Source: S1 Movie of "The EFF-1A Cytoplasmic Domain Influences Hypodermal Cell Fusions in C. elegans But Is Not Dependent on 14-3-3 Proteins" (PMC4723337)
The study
The authors study EFF-1, a membrane protein needed for most cell fusions in the worm, and ask what its cytoplasmic tail and 14-3-3 proteins contribute to fusion in the hypodermis (epidermis), using mutants and live imaging.

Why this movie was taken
It follows one living embryo of the eff-1(zz1) mutant, whose premature stop codon removes nearly all of the cytoplasmic tail of EFF-1A. AJM-1::GFP marks junctions between cells; loss of a junction line between two neighbours is used as a sign that they have fused. The strain also carries the mIs12 transgene, which gives early cytoplasmic GFP in gut-fated cells; this is not the junction marker. Single greyscale panel, maximum-intensity projection of spinning disk confocal planes 1 µm apart through the whole embryo, one stack every 2.5 min. Anterior left, dorsal up. The printed clock is approximate age since fertilization, about 278 to 475 min. Scale bar 10 µm. Any arrows or arrowheads were added by the authors to point at junction sites.

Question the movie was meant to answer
What happens to the junctions between dorsal hypodermal cells in this mutant, and when, relative to the start of embryo movement?

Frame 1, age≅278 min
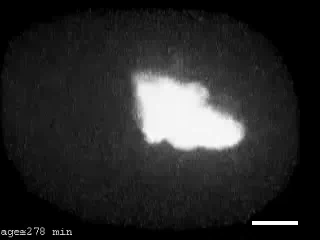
This C. elegans embryo is forming the skin that its fusion machinery will later remodel. In normal development, dorsal hypodermal cells intercalate into a single row while the sheet spreads ventrally to enclose the embryo. Many of the dorsal cells then fuse into the hyp7 syncytium. EFF-1 must sit on both contacting membranes, where its ectodomains join across the gap and drive the two bilayers to merge. The apical junction between partners, which contains AJM-1, is then dismantled, so a lost AJM-1::GFP line serves as an indirect sign of fusion. In this eff-1(zz1) mutant, EFF-1A keeps its extracellular fusogenic part but lacks nearly all of its cytoplasmic tail. The experiment asks whether dorsal cells still fuse without that tail, and when relative to the first muscle-driven movements.

At about 278 min the embryo is still a compact ovoid filling the eggshell, before elongation. The gut-fated cells already express mIs12 GFP strongly, forming an internal mass in the middle and posterior. No continuous AJM-1 outlines are visible around it, so hypodermal junctions have probably not yet accumulated enough marker to detect. Their absence cannot be read as fusion, and the saturated gut signal could also hide faint junctions lying over it in projection.

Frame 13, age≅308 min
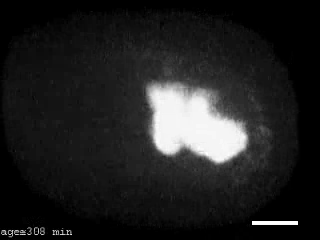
The embryo is still before elongation. Its gut primordium is rearranging while the skin only begins to show junction marker. The mIs12-positive gut cells pull into a more compact, lobed mass: a ventral cleft deepens, a dorsal notch opens from about 293 min, and the posterior lobe becomes blunter and tilts ventrally by 308 min. In normal embryos, gut cells at this age divide, polarize and intercalate into a tube, so these lobes probably reflect cells dividing or shifting, but saturation hides the individual boundaries.

From about 293 min, faint specks and short arcs appear posterior to the gut, and they are clearer by 308 min. They are probably the first AJM-1::GFP gathering at junctions of posterior epidermal cells, although hindgut cells could contribute. No complete dorsal cell outline is visible yet, so neither fusion nor its failure can be scored. The embryo keeps its ovoid shape, with no sign of muscle-driven movement.

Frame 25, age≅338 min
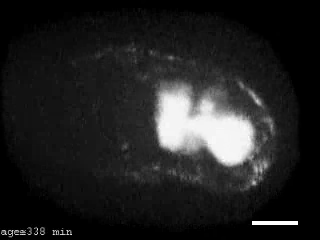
The epidermis is now assembling apical junctions, building the boundaries that fusion would later remove. AJM-1::GFP strengthens first around the posterior, where specks near the dorsal side join into a nearly continuous line between about 313 and 328 min. A few specks also appear dorsal to the anterior gut at about 315 min. Ventral signal emerges from about 323 min and a line farther anterior along the dorsal side by about 328 to 330 min; by 338 min broken lines run along both sides. In other *C. elegans* embryos, junction proteins also gather as puncta before forming belts, so the gaps here probably reflect immature junctions or dim marker. They are not evidence of fusion, because complete outlines were never there to lose. The ventral line may include epidermal cells advancing during enclosure, but its cells cannot be identified.

Meanwhile the mIs12-positive gut primordium narrows into a waist between an upright anterior lobe and a rounder posterior one, consistent with continued rearrangement. No elongation or muscle-driven movement is evident, and dorsal fusion still cannot be scored.

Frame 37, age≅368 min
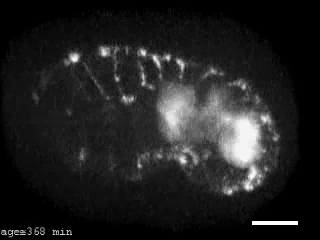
The epidermis has now built its first clear transverse cell borders, but these are probably lateral ones, so dorsal fusion still cannot be scored. Between about 343 and 353 min, AJM-1::GFP specks extend from the dorsal edge into transverse lines, and by 358 to 368 min at least five form a ladder over the anterior and middle body. The long rungs run down the flank, and bright patches mark their upper ends along the dorsal edge. This arrangement fits borders between successive seam cells, with the patches at corners where seam cells meet the dorsal cells and the lower ends at the ventral epidermis. The dorsal cells would then lie over the edge, seen end-on. Borders between dorsal cells would look similar from a more dorsal view, so the identity is not certain. Seam cells normally remain separate in the embryo, so the persistence of these rungs says nothing about EFF-1.

From about 353 min the ventral surface indents and deepens toward a comma shape. In normal embryos, actomyosin contraction in the epidermis, chiefly in seam cells, drives this early elongation (PMC6027879), so junctions must hold the sheet together under tension. No muscle-driven movement is evident. The mIs12 signal fades in the anterior and middle gut but stays strong posteriorly, perhaps through falling expression or cell rearrangement.

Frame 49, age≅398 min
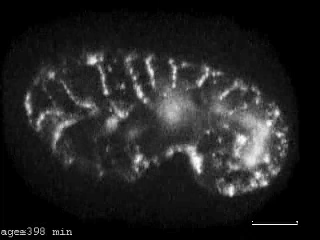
The lateral cells are keeping and reinforcing their borders while the epidermis reshapes the embryo. The five anterior and middle rungs seen earlier can be followed throughout and most gain AJM-1::GFP; two more posterior borders become distinct from about 383 to 388 min. Since these long rungs are probably seam–seam borders, their persistence is the normal behaviour and does not test tailless EFF-1A. The dorsal cells still lie mostly over the edge, so their fusion cannot be scored. A small gap opens near the lower end of one anterior rung by 398 min, but most of that border remains, so uneven marker or tilting of the junction is likely.

The ventral fold deepens smoothly and its junction band brightens, consistent with continued actomyosin-driven elongation. Neighbouring cells shift gradually, without the jerks expected from muscle twitching. From about 383 min, head junctions also strengthen into curved lines, probably head epidermal boundaries.

Posterior mIs12 signal now fades and narrows too, exposing puncta in the tail. Because AJM-1::GFP brightens meanwhile, bleaching alone is an unlikely cause; falling expression, dilution or gut movement could contribute.

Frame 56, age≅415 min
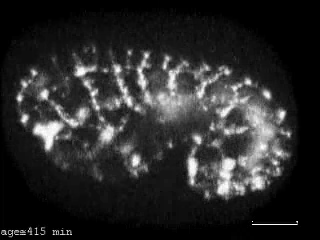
The embryo is rolling gradually, which starts to bring its dorsal cells over the edge into view while the epidermis keeps its borders. The tops of the long rungs move ventrally, and a longitudinal AJM-1::GFP junction with short, fainter transverse borders dorsal to it appears, clearest at 413 to 415 min. The line is very probably the boundary between seam and dorsal cells: the long rungs meet it from below and can be followed back without a break, as expected of seam–seam borders. The short borders above it are therefore the ones that can test EFF-1. Several are thin but can be traced down to the line, so no dorsal fusion is evident yet.

The long seam borders are retained and most gain AJM-1::GFP. The anterior rung with a gap at 398 min is extended again at its lower end.

The ventral fold narrows and deepens as the tail curls. Its crest band thins to puncta after about 403 min, probably because folding changes the view. Movements remain gradual, with no evident twitching.

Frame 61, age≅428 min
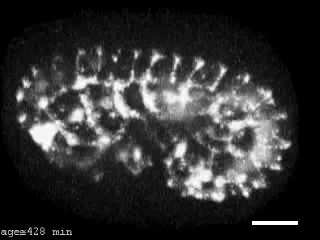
Most dorsal cells are still separate, but one anterior pair is beginning to lose its shared border. The continued roll lengthens the short transverse borders into a regular ladder dorsal to the seam boundary; by 428 min about seven can be followed, most of them reaching or nearly reaching it. One more anterior border is a thin but continuous AJM-1::GFP line from about 415 to 423 min. By 425 to 428 min its middle has dropped to about half its earlier contrast, leaving a compact spot near the dorsal edge and a short stub at the seam boundary. The next border posterior weakens briefly at 425 min but recovers by 428 min, so so local a loss probably marks the membranes merging, with the junction dismantled afterwards. A border near the posterior bend also weakens, but so does the one behind it, so tilting or gut signal could explain that.

In wild-type embryos about 13 dorsal hyp7 fusions are complete by the two-fold stage (PMC5612239), and in the paper's wild-type S4 Movie the hyp7 groups have largely joined by this age on its clock. The many persisting borders therefore suggest that tailless EFF-1A usually fails, or is late.

The tail advances along the ventral side as the epidermis elongates the body. From about 423 min the skin shifts faster, roughly 1 µm per 2.5 min against about 0.6 µm before, in the same direction as the roll, so faster rolling explains it as well as early twitching would.

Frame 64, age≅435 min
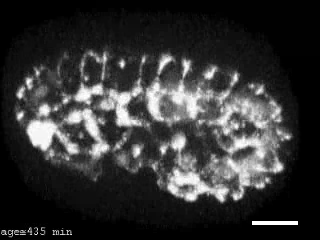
Two pairs of dorsal cells now appear to fuse within minutes of each other. At the anterior site the last link between spot and stub is gone by 430 min, with contrast at background, and the stub fades by 435 min, leaving an isolated AJM-1::GFP spot. A second loss begins in a posterior pair: their border is a slanting line at 428 min, its lower part has thinned by 430 min, and by 433 to 435 min little more than a bright patch near the dorsal edge remains. The borders on either side of both sites stay distinct, so bleaching or the embryo's roll is unlikely to explain losses this local, although local tilting remains possible. Probably tailless EFF-1A has merged these membranes, with the apical junctions dismantling afterwards and leaving similar remnants. EFF-1 without its tail can thus still work, though at few of the borders in view.

The body lengthens gradually, and a junctional ring in the tail flattens as the tail advances. The quicker rolling seen by 428 min continues to 430 min and then slows without clear twitching, though brief twitches could fall between stacks.

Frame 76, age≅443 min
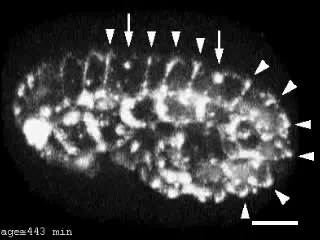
Two dorsal borders have clearly been dismantled, so tailless EFF-1A appears to fuse a few pairs while most neighbours stay separate. At the posterior site, the irregular AJM-1::GFP patch shrinks into a compact round spot by 443 min. No border reforms beneath it, which makes tilting less likely and fits junction remnants gathering after the membranes merged. The anterior spot persists between intact borders with the same look and no border returns there either. The authors' arrows point to these two sites, and their arrowheads probably mark retained junctions, including those around the posterior bend, where I can follow the borders less well.

The retained borders move farther apart as the dorsal cells lengthen along the body axis, and the tail advances anteriorly along the ventral side. Smooth elongation continues between stacks, with no clear twitching, so both losses apparently precede detectable muscle-driven movement. The clock then holds at 443 min, so the later stillness is a pause in the movie, not a biological arrest.

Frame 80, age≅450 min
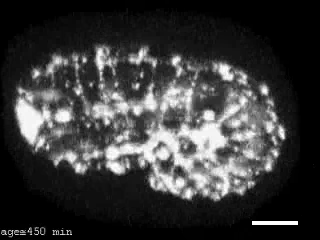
The embryo has probably begun muscle-driven movement, abruptly, between 448 and 450 min. Until 448 min the cells drift only slightly: the retained dorsal borders stay distinct, and the two compact AJM-1::GFP spots remain without any border reforming. Within the next 2.5 min step, the thick curved seam borders leave their positions, the bright head structure shifts to the anterior tip, and junctions are rearranged along the whole body. Elongation had been gradual, so a change this fast and widespread fits body-wall muscle contractions rolling or bending the embryo inside its eggshell.

This places both apparent dorsal fusions before detectable movement, with most neighbours still separate at its onset. Thin, broken transverse lines remain dorsally at 450 min, so some borders probably persist, but I cannot match each of them to an earlier one. A round spot in the posterior trunk, just behind the last of these thin lines, lies about 7 µm ventral to where the posterior remnant was, so the roll has probably carried the remnant there. Movement during the stack can break or duplicate junctions in projection, so these gaps are not evidence of new fusion.

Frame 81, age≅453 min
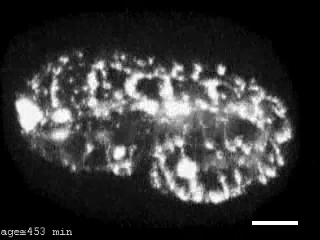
The embryo is now moving repeatedly: the trunk and tail epidermis is rearranged again within one 2.5 min step, while the bright head structure stays close to the anterior tip. A second large displacement strengthens the case for body-wall muscle contraction over a single passive shift. Because the head tip holds while the trunk changes, the body is probably rolling about its long axis and flexing at the tail fold.

Thick AJM-1::GFP borders, including one nearly closed cell outline, now lie along the dorsal side above a heavy longitudinal band. They resemble the earlier seam borders, so the roll may have brought a lateral row uppermost. Thin transverse lines below the band and parallel borders in the folded tail show that many epidermal junctions persist under this mechanical load. I can no longer recognise the two fusion remnants or match individual dorsal borders, so missing lines here cannot be scored as fusion.

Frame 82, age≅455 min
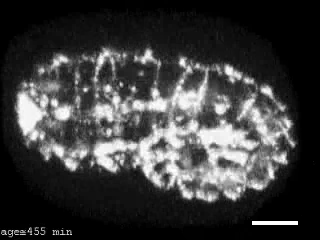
The embryo rolls again within one step, and this time the roll probably returns dorsal epidermis to view. The head structure stays at the anterior tip, while the thick seam-like borders and nearly closed cell outline leave the dorsal side. A third large displacement in succession fits alternating contractions of body-wall muscle.

About five or six long, thin AJM-1::GFP lines now run from the dorsal edge toward a longitudinal band, several of them nearly continuous. Their length and regular spacing resemble the earlier dorsal ladder, so many dorsal cells probably remain unfused after movement begins, consistent with tailless EFF-1A acting at only a few pairs. Some of the breaks seen at 450 min therefore probably came from motion or viewing angle.

Two wider intervals, one in the mid-body and one posterior, contain only isolated spots. They could be the fused pairs with their remnants, but the roll prevents matching, and stretched cells would look similar. Thick borders crowd the folded tail, where overlapping layers prevent scoring.

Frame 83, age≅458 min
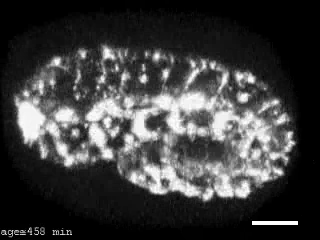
The embryo keeps moving, rolling so that a lateral row of epidermis faces us beneath the dorsal cells. The head tip again holds still, while the folded tail reaches further anteriorly along the ventral side, consistent with continued muscle contraction plus elongation. Thick AJM-1::GFP borders now frame several open cell outlines along the mid-body, probably seam cells, which normally remain separate in the embryo.

Above them, several dorsal borders persist. Two slanting posterior ones shift posteriorly together and can be matched between frames, good evidence that those cells remain unfused after movement starts. The anterior borders look shorter and beaded, which motion or tilt could explain as well as disassembly.

A compact spot just posterior to the slanting pair travels with them, and no complete border appears through it. It is probably the posterior fusion remnant, making the posterior wide interval at 455 min more likely a fused pair, though its identity cannot be traced through the earlier rolls.

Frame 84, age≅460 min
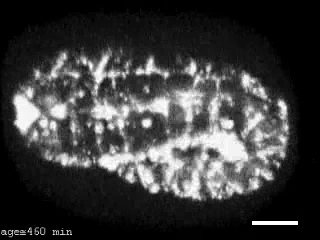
The embryo rolls again within one step, this time probably turning its dorsal side toward us, which gives another look at the fused and unfused cells. The framed seam-like outlines leave the mid-body, and a longitudinal AJM-1::GFP line with short, thick borders projecting above it appears along the upper edge; it could be the opposite dorsal–seam boundary. The head tip stays nearly fixed, as in earlier muscle-driven rolls.

Two compact round spots now lie in the trunk, one mid-body and one posterior, each in a wide interval without a complete border. Transverse borders remain between them. The posterior spot keeps its place just behind two borders that probably match the slanting pair at 458 min, all carried ventrally together. This arrangement fits two fusion remnants separated by unfused cells, but tracing through the roll is uncertain. Longitudinal patches between the borders may be pharyngeal or gut junctions showing through the projection, so finer gaps cannot be scored.

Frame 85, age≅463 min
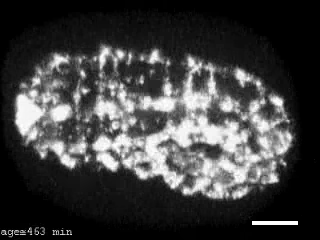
The embryo rolls back within this step, carrying its dorsal epidermis toward the upper edge. The longitudinal AJM-1::GFP line there disappears from the face of the body, leaving tufts along the edge. The two posterior dorsal borders move dorsally together and stay separate, now reaching almost to the edge, so those cells remain unfused through repeated muscle contractions.

The posterior compact spot probably travels the same way, staying just behind that pair. The mid-body spot is gone from its wide interval, but a new rounded patch lies about as far dorsally as this roll would carry it, so it has probably moved over the bright central band instead of dispersing.

The central patches barely move while the skin turns around them. That supports my suggestion that they are junctions of the pharynx and gut, near the body axis. Ventral borders and the folded tail appear clumped and broken, probably from motion and overlap, so no new fusion can be scored.

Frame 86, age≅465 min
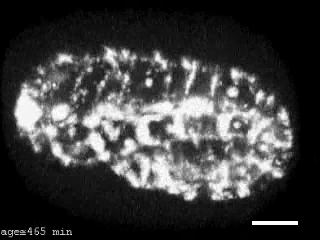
The embryo rolls further in the same direction, turning a lateral row of epidermis toward us and giving the clearest view of the two probable fusion sites since movement began. Thick AJM-1::GFP borders again frame open, seam-like cells below the central band, while the head tip holds still, as in earlier muscle-driven rolls.

Both compact spots shift dorsally and stand out as round and isolated, one mid-body and one posterior, each in an interval without a complete border. The mid-body spot emerges from over the central band, supporting my guess that the roll had hidden it there. Between the spots, the two posterior dorsal borders remain long, thin lines and a third persists in pieces. These cells therefore probably stay unfused, with tailless EFF-1A having merged only a few pairs.

Anterior dorsal borders now form slanting, beaded rows, where motion during the stack or partial disassembly could look alike. No new fusion can be scored.

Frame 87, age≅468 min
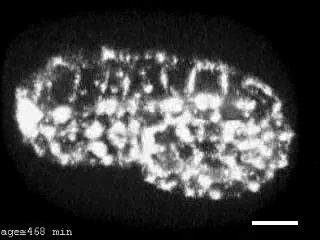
The embryo flexes again, and this time its folded tail draws back. The notch between head and tail moves several micrometres posteriorly within one step, while the head tip stays fixed. Since elongation would push the tail the other way, this probably reflects body-wall muscle contraction bending or shifting the body.

The skin also seems to roll slightly back: the mid-body spot shifts ventrally, and a beaded AJM-1::GFP line appears along the dorsal edge. That line joins the two posterior dorsal borders into a nearly complete frame around one cell, strong evidence that this cell remains unfused. The two borders stand farther apart, perhaps because bending stretches the cell. The border anterior to them, in pieces at 465 min, is now more continuous, so those breaks were probably motion or tilt.

The mid-body spot still lacks a complete border through it. I cannot identify the posterior spot, which may lie over the bright central patches, so its loss cannot be claimed.

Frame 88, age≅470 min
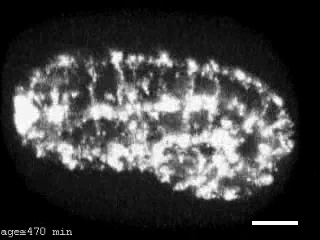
The embryo keeps flexing, and its dorsal skin now shortens along the body axis, probably because dorsal body-wall muscles contract. Two anterior dorsal borders shift posteriorly by roughly 3 µm, while the two borders framing the posterior cell draw closer together. This supports bending, not growth, as the cause of that cell's wider shape at 468 min. The tail notch retreats by another few micrometres, and the head tip stays nearly fixed.

The framed cell keeps both side borders, now thinner, so it is probably still unfused. The two anterior borders form longer, more continuous AJM-1::GFP lines, so much of their earlier beading was probably motion or tilt, not disassembly. Short lines continue across the central band in line with the posterior pair; a small roll may have exposed more of those borders, though lateral junctions could align by chance.

The border just anterior to the pair and both compact spots are no longer identifiable, but blurring and overlap prevent scoring their loss as fusion.

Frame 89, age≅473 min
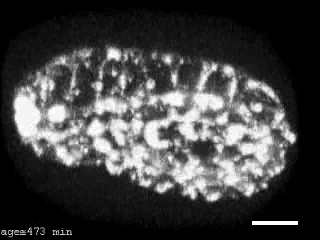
The dorsal skin stretches out again, reversing its shortening at 470 min, which fits dorsal body-wall muscles relaxing or ventral ones contracting. The two anterior dorsal borders move roughly 4 µm anteriorly while the posterior pair shifts about 2 to 3 µm posteriorly, and the cell framed by that pair widens again. The head tip barely moves.

The pair now carries thicker, clearer AJM-1::GFP lines, so their thinning at 470 min was probably motion or tilt, and that cell still appears unfused. A short line returns just anterior to the pair, probably the border I lost at 470 min, so its absence did not mean fusion. A compact round spot also reappears mid-body, with no complete border through it, and another lies just behind the pair. They fit the two fusion remnants by position, although identity cannot be traced through the movements.

Ventrally, thick curved junctions replace the earlier arrangement and the head–tail notch loses definition, probably through rolling and overlap, so fusion cannot be scored there.

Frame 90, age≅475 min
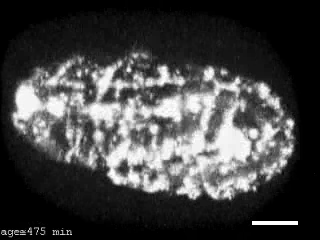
The embryo rolls once more, turning its dorsal skin toward us as at 460 min, so muscle-driven movement continues to the end of the movie. The C-shaped lateral junction leaves the mid-body, and a longitudinal AJM-1::GFP line with thick borders above it returns along the upper side, again probably the opposite dorsal–seam boundary. The central pharynx and gut patches shift much less than the skin.

The posterior pair of borders moves ventrally by roughly 7 µm, and a line now joins their dorsal ends, so the cell they frame very probably remains unfused at 475 min. A round spot just behind the pair moves with it, and another lies mid-body about where this roll would carry the earlier one. Both fit the fusion remnants, though identity remains uncertain.

Overall, tailless EFF-1A probably fused a few dorsal cells before movement began, while several neighbours kept their junctions well afterwards. The tail therefore seems important for efficient fusion but not absolutely required.

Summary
Dorsal hypodermal cells build AJM-1-containing apical junctions, and EFF-1 on both partner membranes can then merge selected neighbours, after which their shared junction is dismantled. At 278 min only the mIs12-positive gut primordium was visible. Junction puncta appeared from about 293 min, posteriorly first, and joined into lines by 338 min. Ventral folding began near 353 min, and the epidermis then elongated smoothly. The long borders seen first, from about 345 min, were very probably seam borders; as the embryo rolled, the dorsal ladder itself came into view between about 413 and 428 min.

Two dorsal borders were then lost. An anterior one, continuous until 423 min, weakened at 425 to 428 min and was reduced to a spot by 430 min. A posterior one thinned at 430 min, was little more than a patch by 433 to 435 min, and was a compact spot by 443 min. Neighbouring borders persisted. Abrupt, repeated displacements from 448–450 min fit the onset of muscle contraction. Several dorsal borders remained traceable through later rolls, and one framed posterior cell was very probably still unfused at 475 min.

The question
Most dorsal junctions that I could follow in this mutant were still present when movement began at 448–450 min. Two were lost shortly before it: the anterior one at about 425–430 min, some 20 minutes before movement, and the posterior one at about 430–433 min, some 15 minutes before. The 423, 428, 430, 435 and 443 min frames show this best. Frames from 455, 465, 473 and 475 min show borders persisting after movement starts. Rolling and overlap prevent a complete count, a possible loss near the posterior bend cannot be scored, and junction loss is only indirect evidence of fusion.

Wild type does more by this stage. In the paper's S4 Movie, a cytoplasmic reporter shows the dorsal hyp7 cells joined into one long syncytium by about 435 min on its clock. In other work only 4±1 hyp7 borders remain at the two-fold stage in wild type, and all remain in an *eff-1(ok1021)* mutant (PMC5612239). Fusion in eff-1(zz1) therefore looks strongly reduced or delayed but not abolished. The strains and markers differ, and one anterior dorsal border also persists in the paper's *ftt-2* S6 Movie, so not every retained line is a failed fusion.

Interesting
1. Junction remnants are long-lived. The two AJM-1 spots were followed until 448 min, and probable matches persist to 475 min. Tail loss may not be the reason: in the S6 Movie, where EFF-1 is not mutated, spots also litter the fused dorsal skin for tens of minutes. Spots occur in unfused seam cells there too, so a spot alone does not prove fusion. I am confident of the early persistence, less so later. Compare spot lifetimes in wild type, adding membrane and endosome markers.

2. Elongation and bending continue with many dorsal cells unfused. Dorsal skin shortened at 470 min and stretched again at 473 min while borders survived, so extensive fusion seems unnecessary for this much shape change. This fits other eff-1 mutants, which hatch on time although body form is later abnormal (PMC12772960). I am fairly sure, though subtle mechanical defects could be missed. Measure elongation rate and strain in wild type, eff-1(zz1) and eff-1 null embryos, and repeat in muscle-paralysed embryos.

3. The mIs12 signal faded from the middle and anterior gut from about 340 to 350 min, before the posterior gut; saturation could hide an earlier start. This could reflect regional differences in expression, dilution by division, or cell movement. I am sure of the fading, unsure of its cause. Track gut nuclei and use a photoconvertible reporter under the same promoter to separate synthesis from loss.

